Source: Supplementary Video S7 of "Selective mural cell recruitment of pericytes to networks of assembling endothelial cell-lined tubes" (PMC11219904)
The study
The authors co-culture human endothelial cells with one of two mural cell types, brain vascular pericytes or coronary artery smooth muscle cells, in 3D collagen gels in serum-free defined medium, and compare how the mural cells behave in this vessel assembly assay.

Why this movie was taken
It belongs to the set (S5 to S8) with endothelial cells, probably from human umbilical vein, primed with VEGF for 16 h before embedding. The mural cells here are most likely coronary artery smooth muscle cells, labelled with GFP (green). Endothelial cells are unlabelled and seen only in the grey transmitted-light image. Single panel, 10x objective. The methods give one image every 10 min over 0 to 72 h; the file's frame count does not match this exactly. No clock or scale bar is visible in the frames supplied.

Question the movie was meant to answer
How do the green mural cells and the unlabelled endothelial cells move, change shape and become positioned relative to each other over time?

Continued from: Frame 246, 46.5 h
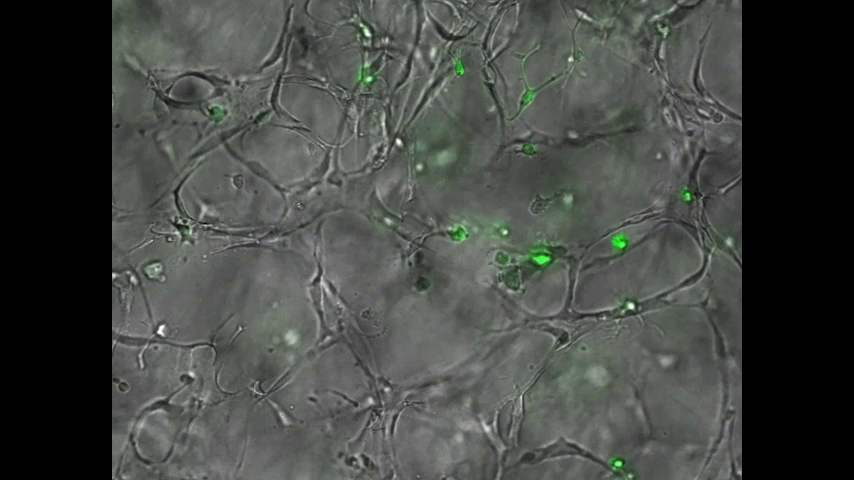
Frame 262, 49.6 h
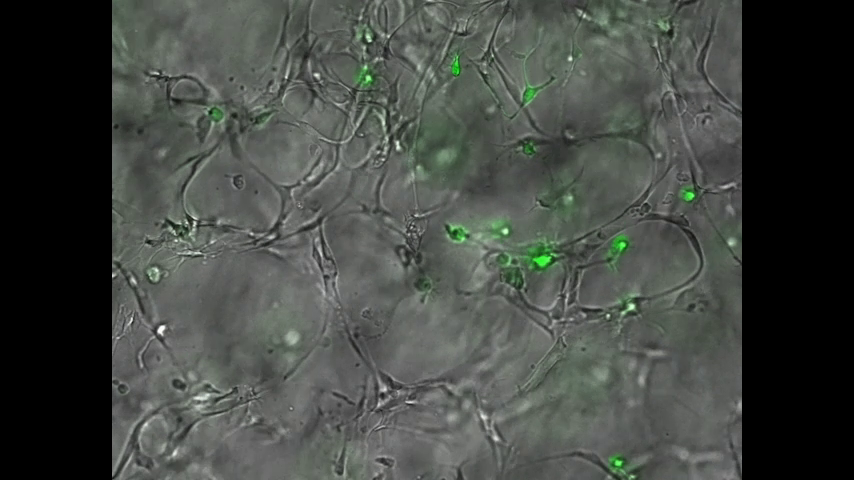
The endothelial cells are enlarging the right-hand network by joining its upper and lower parts. The cord beside the small upper GFP cell advances and curves downward, and by about 48.1 h it meets the ring's upper arch, closing a broad loop. Another endothelial branch descends from above and joins this cord between 48.1 and 49.6 h. Leading protrusions followed by cell bodies would explain both links. A compact cell inside the loop re-extends spikes from 48.1 h.

Other routes fail, consistent with traction overloading weak junctions: the central spindle lets go of its GFP cell by about 47.5 h and compacts into a granular mass, where a fine strand from above then ends. The upper-left polygon shrinks and frays, and the long cord at the far right is lost by 49.6 h.

The mural bodies stay put. The ringed GFP cell elongates and sends processes toward endothelium from about 49.0 h, while the branched upper GFP cell shortens one arm and keeps another touching an endothelial strand. This is active mural contact, but not yet coating.

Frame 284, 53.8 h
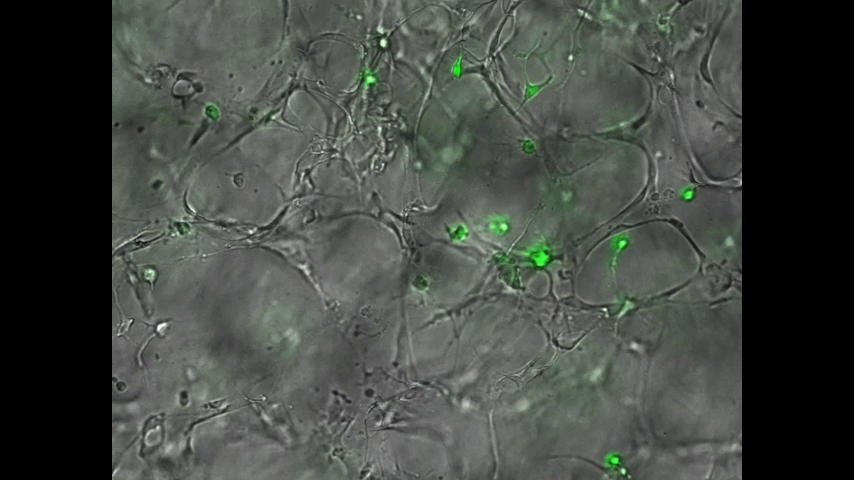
The endothelial cells are replacing one route between the upper and lower networks with another. The leg descending from the left junction breaks by about 50.9 h, and its upper part shortens. Meanwhile, the compacted central cell site opens out: a thick process extends downward from about 51.7 h, then thins to a cord approaching the lower network by 53.8 h. The granular mass was therefore not a dead end, though cells passing through could also explain its change. A strand from above thickens to the same node, and the left cord arches into it, consistent with cell bodies and actomyosin tension moving along new adhesions. The lower network loses several branches.

Mural bodies still hold their places, but the ringed GFP cell extends a long process from about 50.3 h toward the GFP cell on the ring's lower wall, which itself becomes flatter along the cord. This is sustained mural probing and perhaps local spreading, although wrapping cannot be seen. Elsewhere, an endothelial tip reaches the teardrop-shaped GFP cell by about 53.0 h, again making contact by moving to it.

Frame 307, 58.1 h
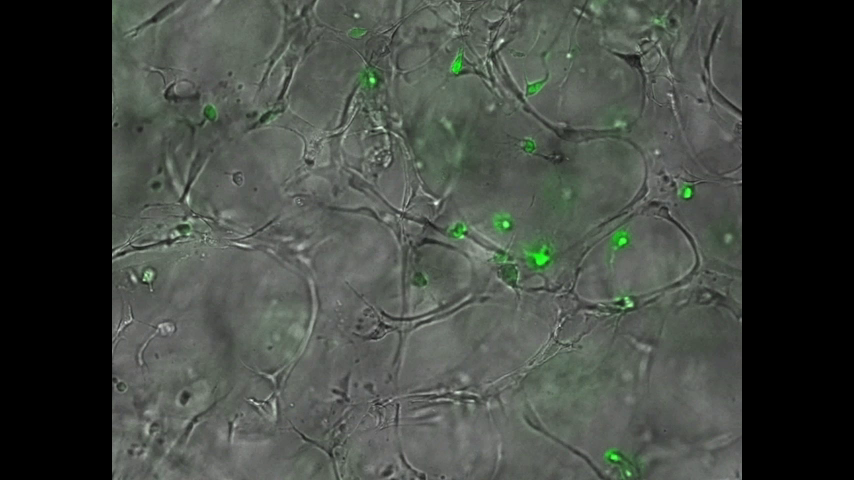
The endothelial cells are regrowing failed branches toward new partners, as expected if leading processes find adhesion sites and cell bodies then follow. The broken leg below the left junction extends again from about 55.3 h, meets a forked endothelial cell below by about 57.4 h, and becomes a long, smooth cord. Near the centre, a lower cord advances left, reaches or crosses the vertical strand by 55.3 h, then sends forked processes into open gel. Depth overlap could mimic that junction. By 57.4 to 58.1 h, another cord runs diagonally past two stationary GFP cells, while the small loop beneath the bright one collapses.

The mural evidence is mixed. The ringed GFP cell shortens its long process and its lower-wall neighbour compacts, so their possible spreading was transient. However, the spindle-shaped GFP cell on the upper-left cord is still aligned with it, some 15 h after it first lay along a cord there, even as the endothelial strands around it change. It is the most persistent candidate for mural association, although wrapping is not resolved.

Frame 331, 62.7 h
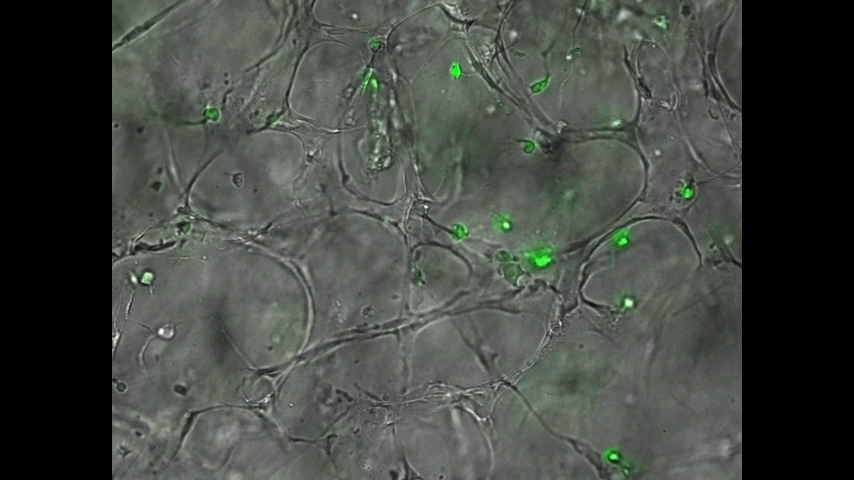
The endothelial cells are joining the central and lower-left networks with a long new through-route. From about 60.4 h the forked end of the lower central cord lengthens leftward, reaches the left cord's lower junction by about 61.9 h, and straightens into a smooth sweep, as expected when cell bodies and tension follow a successful protrusion. From below, an endothelial spindle elongates upward past the lower cord toward this sweep.

Other links fail: the diagonal cord past the two GFP cells thins from 59.7 h, and the right-hand ring opens by 62.7 h, its lower-wall GFP cell staying behind. A new strand from the ring's upper arch reaches the fixed bright GFP cell.

The upper-central mural cell, which migrated here earlier on long processes, has pulled most of them in and shortens to a small rod beside the upper endothelial cord. It edges a little further after about 59.7 h, by less than half its own diameter; at this scale endothelial pulling would serve as well as migration. The GFP spindle at upper left remains on its cord, still the best candidate for lasting association, although wrapping is unresolved.

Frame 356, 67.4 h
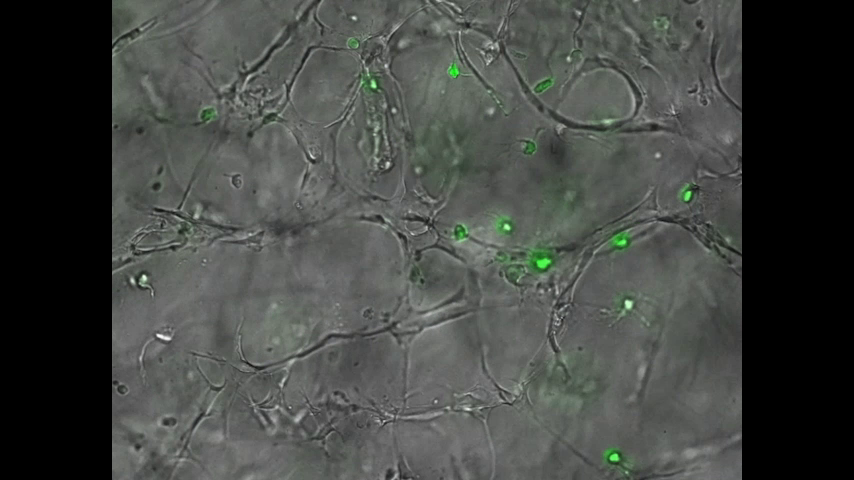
The endothelial cells are moving out of several cords, and the emptied links then fail. On the left, a thick endothelial body travels down the curved cord and reaches the lower junction by about 64.2 h. The cord behind it thins steadily and is gone by 67.4 h, as expected from actomyosin-driven translocation and rear release. Endothelial cells at that junction then fan out into forked sprouts, while the lower-left link frays.

On the right, the broad loop thins by 65.0 h and opens by about 65.9 h. Its upper cords instead bend into a smaller, smooth-sided loop, with faint GFP signal still along the lower wall: possible mural association, though depth overlap is not excluded.

Most mural bodies stay put as endothelium leaves. The lower-right cord thins and breaks from its GFP cell, and the former ring-wall cell puts out spiky processes. The upper-central mural cell rests as a short rod next to the thickened upper cord and moves by less than half its diameter, so its migration has largely stopped. A line of GFP fragments lies along an endothelial strand where it earlier held a process, perhaps left behind as that process withdrew. The GFP spindle at upper left stays on its cord.

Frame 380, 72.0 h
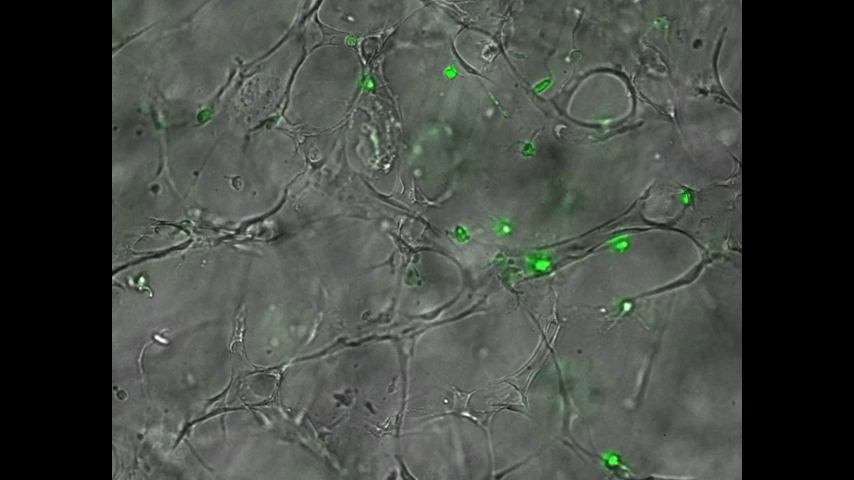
The endothelial cells are still rebuilding routes as the recording ends, pushing cords up to stationary mural cells. From the right-hand junction, an endothelial strand reaches the spiky GFP cell by about 69.7 h and thickens into an arch, as expected if cell bodies follow the first contact. The branch left of it extends downward from about 69.7 h and meets the lower-right GFP cell by 72.0 h. The lower central cord now runs past the bright GFP cell toward the right-hand network, where parallel walls could be a tube or two neighbouring cords.

Forked endothelial cells at lower left close a small loop, while the lower horizontal cord breaks, so turnover persists. The upper-right loop rounds and loses its tail, consistent with traction redistributing.

Mural bodies barely move now, changing mainly their processes. Faint GFP signal remains on that loop, and the GFP spindle keeps its place on the upper-left cord, but wrapping is unresolved. Over 72 h, mural positioning has mostly followed endothelial movement. The exceptions are the upper-central mural cell, which travelled about four of its own diameters on long processes, and the upper-left spindle, which has lain along cords for about 30 h. Recruitment and coating are therefore rare here, not absent.

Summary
In this assay, endothelial cells build vessels by gripping and cutting collagen, joining neighbours and forming lumens, and in pericyte co-cultures their PDGF-BB helps recruit mural cells (PMC9441561). Here, dispersed, mostly rounded endothelial cells (0 h) elongated and linked by about 5 h, then made multicellular cords by 10 h and a branched network by 20.9 h. The network never settled. Leading processes crossed gaps, cell bodies followed and links thickened, while other links thinned and broke, probably because actomyosin traction exceeded junction strength. Loops opened and closed through 35.3 and 49.6 h. By 72 h, longer smooth cords and rounded loops were present, but turnover continued. Paired walls suggest lumens without proving them.

Most GFP-labelled mural cells, probably coronary artery smooth muscle cells, stayed compact near their starting sites. They rounded, ruffled and extended processes that were mostly short-lived, while endothelial cords came to them, passed them and often left. Two cells did more. The upper-central cell polarized from about 30 h, grew long forked processes and migrated along them, fastest at 37 to 41 h. One upper-left cell became a spindle by 35 h and lay along endothelial cords from about 42 h to the end.

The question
The movie answers this largely. Endothelial cells elongate, migrate and rewire, whereas mural bodies mostly stay fixed and compact. Of 13 mural bodies that could be followed, 12 ended less than two body diameters from where they began; the upper-central cell moved about four. Relative position is therefore set mainly by endothelial traffic: at 20.9 h a right-hand cord had withdrawn from its GFP cell, while at 49.6 h a loop enclosed another that had hardly moved. The upper-left spindle and faint GFP on the upper-right loop (72 h) may be association, but wrapping is unresolved in one plane.

Companion movies give a contrast. In S5 and S6, presumably pericytes, many GFP cells elongate and lie along cords: their median length-to-width ratio rises from about 1.3 to 1.9 by 46 h. Here it falls from about 1.4 to 1.2, and in S8 it stays near 1.4. This supports a mural-type difference and the guess that these are smooth muscle cells, although the identities are inferred from the same behaviour.

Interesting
First, endothelial links keep failing to 72 h. Little mural coverage or basement membrane could leave them unstable. In the last 24 h, the cord pattern correlates with itself 12 h later at about 0.39 here and 0.44 in S8, against 0.49 to 0.55 in S5 and S6, although S5 and S6 were no steadier in the first day. With two movies of each kind this is suggestive only, and weak junctions alone might suffice. Compare link lifetimes with pericytes, without mural cells and with low-dose myosin inhibition, imaging VE-cadherin and collagen IV.

Second, one mural cell migrated while its immediate GFP neighbour stayed put. The response may need local endothelial contact, since its process grew toward endothelial branches, or the cells may differ in receptor level or health. One cell cannot decide, so my confidence is low. Image PDGF receptor-beta activity in single mural cells and test PDGF-BB blockade.

Third, some compact, spiky endothelial cells re-extend and rejoin the network, such as those at 11.6, 18.6 and 21.8 h. Rounding may be a reversible phase between adhesions. I am fairly confident for spiky cells, but less so for granular masses, which may be dying cells with others passing through. Track single labelled endothelial nuclei with a caspase reporter.

